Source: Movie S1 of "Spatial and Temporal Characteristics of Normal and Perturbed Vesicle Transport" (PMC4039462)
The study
The authors grow primary neurons dissociated from the brains of wandering third-instar Drosophila larvae on coated glass-bottom dishes, and film fluorescently tagged proteins, vesicles and organelles moving in their neurites at day 1 and day 2 of culture, in normal neurons and in neurons with reduced motor proteins.

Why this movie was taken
It is part of the basic description of the cultures, made to assess microtubule polarity in the neurites. It shows one living neuron at day 1 expressing EB1-YFP (UAS-EB1-YFP driven by the pan-neuronal driver APPL-GAL4), with no motor reduction. EB1 binds the plus ends of growing microtubules, so moving EB1-YFP particles report the direction of microtubule growth. Single grey-scale panel, brighter meaning more YFP; inverted wide-field fluorescence microscope. One frame every 0.5 s, 150 frames, about 75 s in all; played at 6 frames per second. No scale bar or clock is printed; the pixel size is not stated for this movie.

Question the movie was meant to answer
Where is EB1-YFP in the neuron, do particles of it move along the neurites, and in which directions in the longer and shorter ones?

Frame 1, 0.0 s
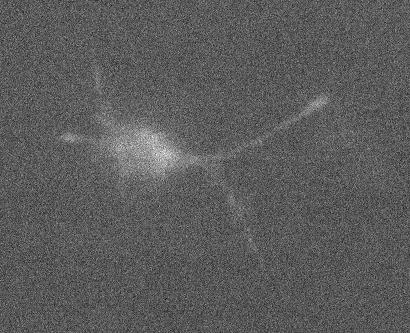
A single cultured larval brain neuron, one day after plating, has regrown several neurites from its cell body, and each is supported by microtubules that grow and shrink at their ends. EB1 binds the freshly added tubulin at growing plus ends and falls off behind, so a growing end normally appears as a short moving comet, while unbound EB1 gives a diffuse cytoplasmic glow. Comet direction therefore reports microtubule polarity, which decides where motors carry cargo: most kinesins walk toward plus ends, dynein toward minus ends. In other Drosophila neurons, mature axons hold mostly plus-end-out microtubules and dendrites mostly minus-end-out, whereas young neurites can be mixed; the movie tests which pattern applies here.

At this moment EB1-YFP is most abundant in the cell body, especially beside the base of the main process, probably because the thick soma holds a large soluble pool. That process forks into a long branch, brighter toward its end, and a fainter one; two shorter neurites leave the opposite side, one ending in a bright swelling. The bright ends could hold clustered plus ends or simply more cytoplasm. No comet can be identified with confidence above the noise, and one frame cannot give direction, so polarity remains open.

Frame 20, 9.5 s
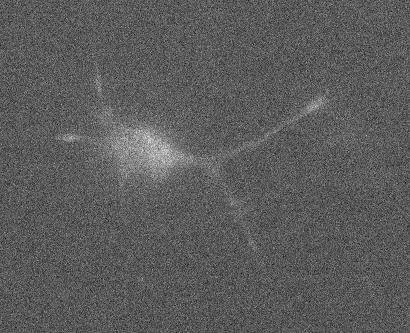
The neuron keeps its EB1-YFP distribution essentially steady for these 9.5 s: the soma stays brightest, and the outer bright region of the long branch and the swelling on the short neurite do not travel. Taken together, the frames of this interval show that the long branch's bright region is not its true tip, because a much fainter straight process continues beyond it, and another continues beyond the upper short neurite. Other very thin processes leave the soma and the fork. They are probably filopodia or thin neurites holding little EB1, so the bright regions are swellings behind them.

In comparable larval cultures, microtubules grow at about 5 µm/min and EB1 is not enriched at the axon tip (PMC9550224). One comet would therefore have shifted by about 0.8 µm here; a larger local volume of cytoplasm explains a standing pool more simply, though stalled ends remain possible.

The fainter branch carries a compact patch beside a flat, triangular widening with a thin side process, and a second spot farther out. The upper short neurite has an elongated focus that stays in place. No directed run is resolved, and polarity remains open.

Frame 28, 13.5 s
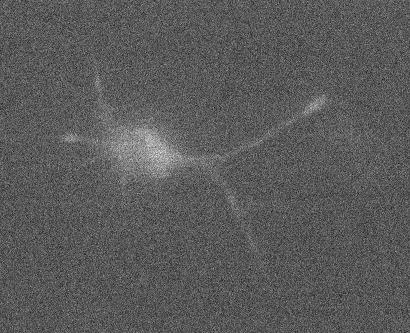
The neuron redistributes a little EB1-YFP within the upper short neurite: its elongated focus gathers into a shorter, brighter one by about 13 s without travelling along the neurite. Cytoplasm collecting in a small varicosity would do this; a comet would have moved on, so this does not give microtubule direction.

Elsewhere the pools stay put. The bright regions of the long branch and of the other short neurite hold position, which strengthens the case for standing pools over single travelling comets. At about 5 µm/min, 4 s allows only some 0.3 µm of growth, so slow or dim plus ends could still be missed. The fainter branch keeps both its patch beside the triangular widening and its outer spot, with no consistent shift outward or inward.

Within the soma, the brighter band facing the main process persists, so it reflects a real uneven distribution. It may be thicker cytoplasm beside the nucleus or a denser microtubule array; EB1 alone cannot separate these. Polarity remains unresolved.

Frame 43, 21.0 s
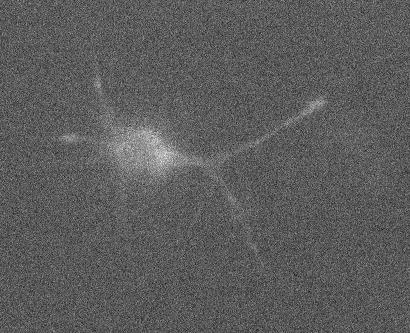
The neuron's EB1-YFP pattern holds its overall layout, with one modest difference: the shaft of the long branch just behind its bright region now carries more signal. A patch there brightens from about 15 s and stays at nearly the same spot, without a run toward the tip or the soma. A single plus end growing at about 5 µm/min would have covered some 0.6 µm in 7.5 s, so this looks more like several ends starting and stalling, or soluble EB1 gathering in a slightly thicker stretch of neurite. I would not call it a comet.

The upper short neurite keeps its compact focus partway along it, again without net travel, and the fainter branch's two spots also hold position. In the soma, the base of the main process remains brightest; its small rise at the end comes with a slight brightening of the whole field, so it does not show EB1 collecting there or leaving for the neurite. No direction of microtubule growth can yet be assigned to either the longer or the shorter processes.

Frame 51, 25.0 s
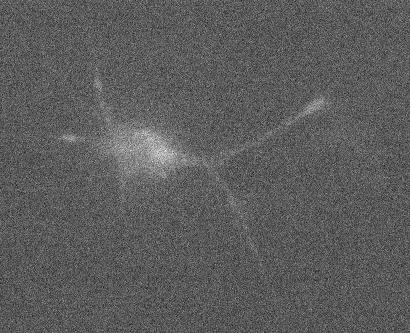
The fainter branch shows the first shift along a neurite: its outer EB1-YFP spot, steady until now, lies slightly farther from the soma by 25 s. One plus end growing outward could do this, but so could one site fading while signal rises beside it, and the step is small and close to the noise, so I would not assign polarity from it. The patch nearer the fork looks most compact near 22.5 s and then blurs without moving, as a fixed varicosity would.

The upper short neurite's focus, compact and still since about 13 s, begins to sit very slightly nearer the soma. The bright regions of the long branch and of the other short neurite hold position, so their pools still look like standing cytoplasm.

The very thin process on the lower side of the soma is present throughout, although single frames show it only intermittently. Its flicker reflects EB1 near the detection limit, not new outgrowth. Polarity remains open.

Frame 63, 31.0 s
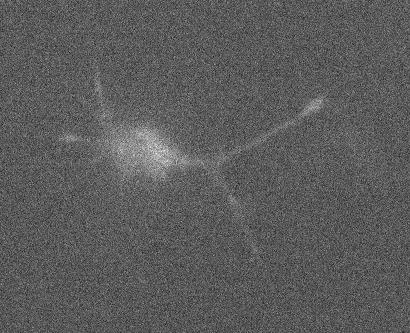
The upper short neurite begins to spread its EB1-YFP: the compact focus stretches and its brightest part edges toward the soma from about 26 to 31 s, while a second patch near the soma starts to show. The slide is short but continues in one direction across successive seconds, so it is more than flicker. A plus end growing toward the soma could produce it, meaning a minus-end-out microtubule, but a varicosity whose cytoplasm is being drawn out is at least as likely, because the whole broad focus deforms and no narrow comet separates from it.

On the fainter branch, the outer spot stays at its new, slightly more distant place and the patch nearer the fork stays fixed. The long branch's bright region does not advance; at about 5 µm/min, a plus end would have moved some 0.5 µm in this time. The very thin lower process also persists near the detection limit. Polarity remains unassigned.

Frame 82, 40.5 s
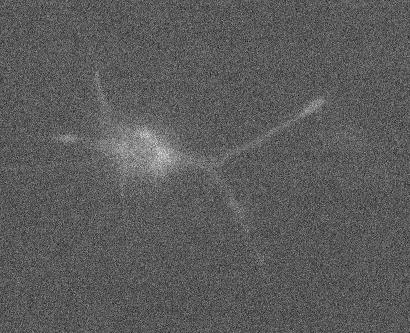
The upper short neurite now moves its EB1-YFP in both directions. Its focus slides toward the soma, then by about 35–38 s divides: one part reaches the base of the neurite, about a fifth of a soma length from where it lay at 31 s, while the other pushes a smaller distance outward, leaving the middle dimmer. Microtubules growing both ways would look like this and would mean mixed polarity, as found in fly axons through the first day of culture (PMC4739764). However, the total signal in the neurite stays nearly constant, so a packet of cytoplasm drawn out along it explains the change at least as well.

On the fainter branch, the outer spot shifts outward over about 36–40.5 s, while the patch nearer the fork stays fixed. This could be outward microtubule growth, or one site fading as another brightens. The swelling on the other short neurite lengthens slightly outward and becomes dimmer at its centre without gaining signal, so it is reshaped and not filled. The long branch's bright region does not advance.

In the soma, the stronger signal keeps its curved shape on the side facing the main process, probably cytoplasm packed around an off-centre nucleus, though no nuclear marker confirms this.

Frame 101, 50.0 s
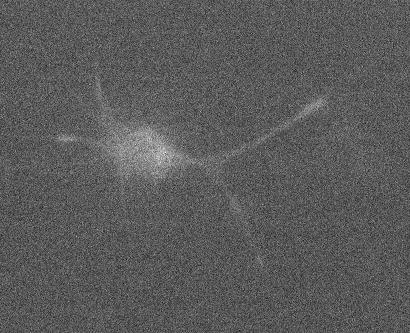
The upper short neurite reaches its widest EB1-YFP spread and then begins to draw back in. Its outer edge lies farthest from the soma at about 42–44 s, when the neurite is a long, even streak, and withdraws by 48–50 s as signal returns to the middle. The whole pool spreads and returns, so reversible movement of cytoplasm, perhaps a varicosity being stretched, now seems more likely than comets that grow out and disappear. Growing ends within it cannot be excluded.

On the fainter branch, the patch nearer the fork is fixed, while the outer spot completes its outward shift by about 41 s and then stays, becoming brighter near 49 s. It therefore moved a short way and stopped, or a second site took over. The short neurite's swelling keeps its slightly longer shape without extending further, and the long branch's bright region does not advance.

In the soma, the upper part of the curved band is less distinct by 50 s while the base of the main process stays bright; with no matching rise in the neurite, this is not evidence of export. Polarity remains unassigned.

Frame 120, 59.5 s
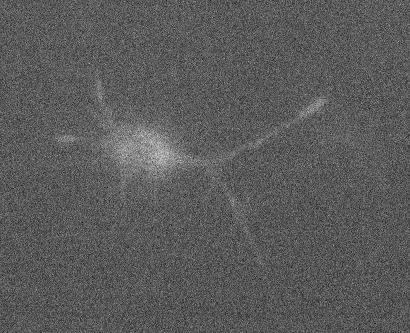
The upper short neurite gathers its spread EB1-YFP again, now at a site nearer the soma than the earlier focus. The signal lies in two weak parts at about 52 s and forms a single broad focus from about 55 s. The total in the neurite is almost unchanged, so one pool is moving back and forth; no plus end crosses the neurite as a separate comet.

The fainter branch's outer spot stays at the place it reached earlier, perhaps slightly farther out, and the patch nearer the fork stays within a very short stretch. That patch is probably EB1 held in a varicosity. A weak patch midway along the long branch, visible in the same place since the start, likewise suggests a slight thickening or repeated stalled growth more than passing comets.

The bright regions of the long branch and of the other short neurite hold position, and the very thin lower process persists near the detection limit. Polarity remains unassigned: the only large movement, in the upper short neurite, has now reversed.

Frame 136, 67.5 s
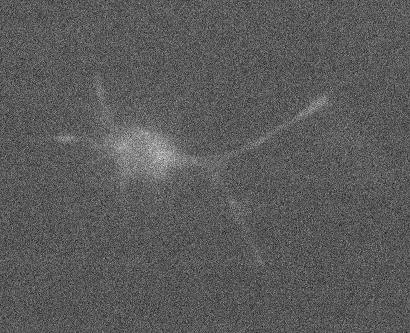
The upper short neurite continues to concentrate its EB1-YFP: the regathered focus becomes brighter by about 67 s and stays nearer the soma than the focus of 13–25 s. Nothing travels away from it, so this fits cytoplasm collecting again in a varicosity better than steadily growing microtubules.

On the fainter branch, the patch nearer the fork again keeps its place, and the spur at its side in single frames belongs to a lasting structure: a flat, triangular widening that gives off a thin side process, present since the start. This is probably a small lamella or an early side branch. Its wider cytoplasm beside the neurite would explain why soluble EB1 keeps appearing there. The outer spot stays at its more distant site.

The long branch's bright region varies slightly in length without a clear advance, so outward growth cannot be inferred. In the soma, a second bright area near the short neurites shows at 61 s and again at 67.5 s; it is probably fluctuation within the cytoplasmic pool. Polarity remains unassigned.

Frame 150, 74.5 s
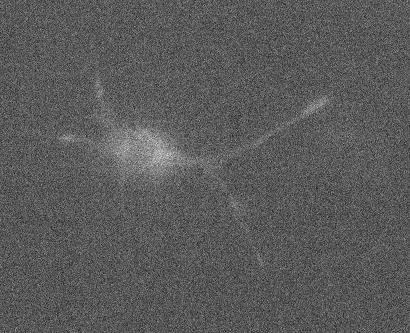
The upper short neurite ends with its EB1-YFP compact again, almost as bright as at 13–25 s but about a sixth of a soma length nearer the cell body. It has therefore gathered, spread both ways and regathered with little change in total signal, which favours a mobile pool of cytoplasm over individual comets, although microtubule growth in both directions could contribute.

The short neurite's swelling broadens toward the soma by 74.5 s while its outer edge stays near the place it reached at about 37 s, so this is a change of shape and not inward growth. The long branch's bright region holds position. On the fainter branch, the patch nearer the fork and the triangular widening with its side process persist, and the outer spot remains at its more distant site.

Over the whole movie, EB1-YFP fills the soma and reaches both long and short neurites. It moves in both directions in one short neurite and shifts outward in one longer branch, but no narrow comet can be followed. These movements fit mixed growth without proving it, so polarity remains unassigned. Absence of clear comets does not mean that microtubules are static; dim or brief ones would be hidden by noise.

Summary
This larval neuron, one day in culture, has several neurites supported by microtubules. EB1 binds growing plus ends and exchanges with a soluble pool, so a comet's direction would report local polarity and hence which way kinesins and dynein carry cargo. From 0 to 74.5 s, EB1-YFP stayed most abundant in the soma, especially beside the base of the main process. That process forks into a long branch with a persistent bright swelling and a fainter branch with a fixed patch, a triangular widening with a side process, and an outer spot. Much thinner processes continue beyond the long branch's swelling and also leave the soma and fork.

The main change was in the upper short neurite. Its focus became compact at about 13 s, edged toward the soma from about 26 s, divided at 35–38 s into an inner and an outer part, spread widest at 42–44 s, and gathered again from 55 s at a site nearer the soma. Its total signal changed little, so one mobile pool of cytoplasm is the simplest explanation. The fainter branch's outer spot shifted outward between about 22 and 41 s and stayed there. The other short neurite's swelling lengthened slightly outward between about 32 and 37 s, and its outer edge remained there.

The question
The movie answers this partly. EB1-YFP fills the soma and is present in longer and shorter neurites, enriched in the long branch's swelling and the short neurite's swelling. Particles, or broad patches, of it do move. In the upper short neurite, movement goes both toward the soma and outward (26–44 s), and the outward part later reverses. In the fainter, longer branch, one spot shifts outward by roughly a quarter of a soma length (22–41 s); it may be one moving spot or one site fading as the next brightens. The long branch shows no convincing run.

If these movements follow growing plus ends, the short neurite has mixed polarity and the fainter branch holds some plus-end-out microtubules. Mixed growth would agree with other fly axons during the first day of culture (PMC4739764). But the patches are broad and mostly reversible, and no narrow comet can be followed, so I do not assign polarity. On the longer branches, a steady comet lasting about 15 s and a quarter as bright as the fainter branch's fixed patch would probably have stood out; shorter or dimmer ones could be hidden.

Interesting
First, the upper short neurite's pool spreads both ways and regathers within about 40 s, at nearly constant total. The outward shift on the fainter branch and the lengthening of the other swelling overlap with it at about 33–41 s, with no clear change of focus. A brief change in tension or cytoplasmic flow across the cell could link them, but the timing may be chance. I am confident of the upper neurite's change, less so of the link. A soluble fluorescent protein and a membrane marker filmed with EB1 would separate moving cytoplasm from growing microtubules.

Second, the long branch's bright region is a swelling followed by a much thinner process, and its sister branch holds less EB1-YFP. In comparable cultures EB1 is not enriched at the axon tip (PMC9550224), so the swelling probably reflects local volume, perhaps a growth-cone base with a filopodium beyond. I am confident of the structure, not its identity; actin and microtubule markers, followed to day 2, would test it.

Third, somatic EB1-YFP stays concentrated toward the main process. This could reflect an off-centre nucleus, or microtubules growing from the soma toward the axon, as fly sensory neurons do from the somatic Golgi (PMC7394546). I am confident of the asymmetry but unsure of its meaning. Nuclear, Golgi and γ-tubulin markers in confocal sections would test it.

